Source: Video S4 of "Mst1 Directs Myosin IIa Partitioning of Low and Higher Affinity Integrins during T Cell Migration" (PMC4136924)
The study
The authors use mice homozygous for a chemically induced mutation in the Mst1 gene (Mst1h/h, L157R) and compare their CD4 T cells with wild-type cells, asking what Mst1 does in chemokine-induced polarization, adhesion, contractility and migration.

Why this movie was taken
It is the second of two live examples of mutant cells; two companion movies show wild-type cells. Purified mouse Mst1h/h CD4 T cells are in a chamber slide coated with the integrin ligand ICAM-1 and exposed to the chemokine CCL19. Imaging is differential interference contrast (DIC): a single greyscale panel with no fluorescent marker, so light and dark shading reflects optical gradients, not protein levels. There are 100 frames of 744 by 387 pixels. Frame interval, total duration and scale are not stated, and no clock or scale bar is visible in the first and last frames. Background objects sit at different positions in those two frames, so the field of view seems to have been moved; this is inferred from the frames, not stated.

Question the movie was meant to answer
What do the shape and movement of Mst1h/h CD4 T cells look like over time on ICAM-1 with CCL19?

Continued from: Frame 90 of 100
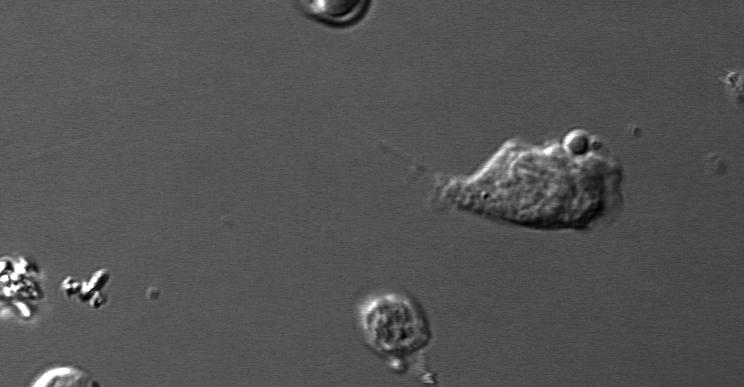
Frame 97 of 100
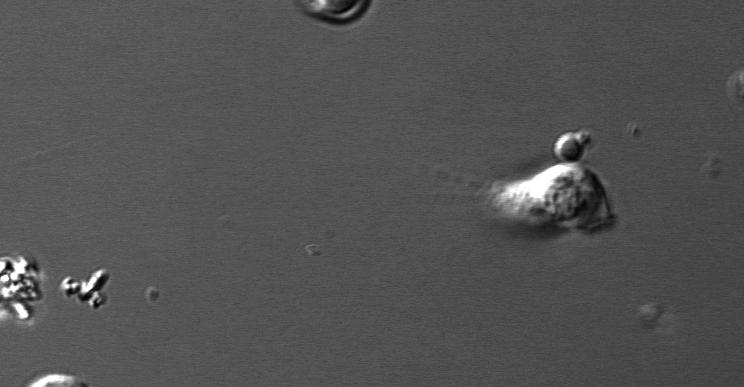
The mutant cell goes through another contraction cycle, compacting and rounding without net advance. Against the fixed clusters, its lamella gains slightly, then pulls back and persists only as a folded sheet at the front corner away from the nearer round neighbour. Meanwhile a thick, steep edge appears beside the round object and spreads around the granular front body, turning the flat wedge into a dome on a stalk.

The rear gains little at first, then retracts quickly. It swells, loses its granular detail and ends smooth and blurred, so it has probably lifted off the ICAM-1. Body rounding before rear retraction fits rising myosin II-driven cortical tension followed by adhesion release, though focus may exaggerate the late blur. Faint fibres remain over ground the tail has left, so some tethers probably persist.

The object stays against the flank, shifting slightly rearward and inward as the cell compacts, so it may be stuck to the membrane rather than simply passed. The granular cell behind drifts out of view.

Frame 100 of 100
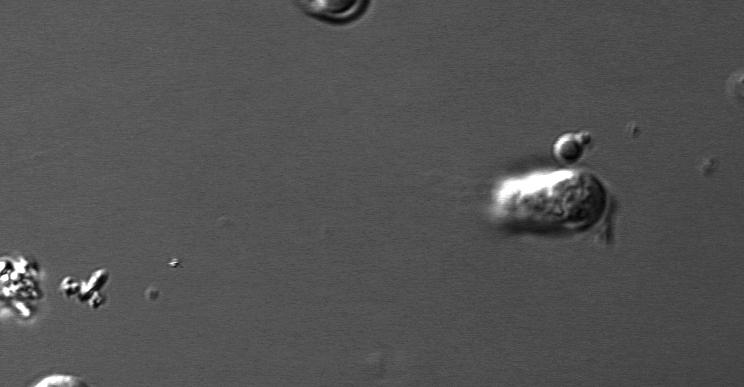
The mutant cell stays contracted and makes no net advance as the movie ends. Its front and rear hold nearly the same ground while the tapered stalk fills out, turning the dome-on-a-stalk into a blunt cylinder. The quick rear retraction has therefore stalled. Cortical tension, probably from myosin II, may be pushing cytoplasm into a rear that has lifted off the ICAM-1, as its blurred end suggests, though focus may contribute.

The folded front sheet collapses toward the body, then gives way to a faint fringe that sharpens into a small ragged flap at the same corner. Actin assembly probably continues there without enough adhesion to pull the body forward. The fibres behind fade, but release is uncertain. The round object stays put as the cell's flank draws in slightly, so firm attachment is less likely.

Overall, this mutant cell polarizes, turns and crawls in uneven protrusion-contraction cycles, with rear tethers often persisting. Attributing that pattern to mutant Mst1 still requires the wild-type movies.

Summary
A T cell crawls by coupling CCL19–CCR7 signalling to LFA-1 grip on ICAM-1, actin-driven protrusion at the front and myosin II contraction at the rear. No clock is given, so times are frame numbers. In frames 1–14, this Mst1h/h cell gathered its back into a tail at a flank knob and crawled away. It stretched and pulled free of a particle (14–23), glided briefly (27–29), and slowed at the front by frame 33, trailing long fibres. It rounded up by about frame 45 and re-spread behind a new lamella (46–55). Its front split in two (61), became single again from the cleft (65), and the cell turned by about 40 degrees (65–77). It then returned to nearly its earlier course; a renewed lamella (79–80) divided around a loose object and merged again (86–90), before the cell compacted with a blurred, probably lifted rear (97–100). Against the fixed clusters, it travelled roughly seven cell diameters, more than half of them by frame 33. The actin, myosin and integrin roles are inferred, because DIC shows only form and movement.

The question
The movie answers the question clearly for this one cell and only partly for Mst1h/h cells in general. The cell polarizes, extends lamellae, turns and migrates on ICAM-1 with CCL19. Its shape is unstable, passing from a teardrop (frames 27–33) to a flattened form with a side lobe (55), a tapered body on a granular stalk (79) and a blunt cylinder (100). Its progress is uneven: fast at first (1–36), slower later (55–90), with near-stalls while it rounds, re-spreads or compacts (41–55, 90–100). Rear retraction occurs repeatedly, but tethers often linger. Mutant Mst1 therefore does not abolish migration here. The two wild-type companion movies also show cells that migrate, trail fibres and split their fronts, so none of these features alone marks the mutant. Whether polarity, adhesion, contractility or speed is reduced needs more cells and a known timescale and scale.

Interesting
1. Long retraction fibres persist while the body advances (about frames 25–76), reaching roughly two cell diameters at frame 63. After the turn they stay curved along the old path instead of pulling straight, so they are probably stuck down along their length or slack. The other mutant movie shows a similar lasting trail that follows a bend. One wild-type cell also trails fine fibres and the other only a short frayed tail, so fibres are not unique to the mutant, but slower release remains possible. Persistence is fairly certain; its cause is not. Test by imaging labelled LFA-1 and membrane in both genotypes, with acute LFA-1 blockade.

2. Net travel per frame falls to less than half after about frame 36, and the rear blurs at the end. The cell may be losing traction, adapting to CCL19 or suffering from long imaging. The slowing is moderately certain if frames are evenly spaced; lifting is less certain. Test with interference reflection microscopy, traction measurements, fresh CCL19 and reduced illumination.

3. A divided front became single again through protrusion from the cleft (61–65) or a sheet bridging it (86–90), rather than one lobe simply winning. One wild-type cell instead resolves a split by one lobe extending while the other shrinks; the other divides its front at a round cell and becomes single again as it passes. Membrane tension or local Rac activity might decide which happens. So few events are only suggestive. Test with Rac and actin reporters, fixed obstacles and tension probes.

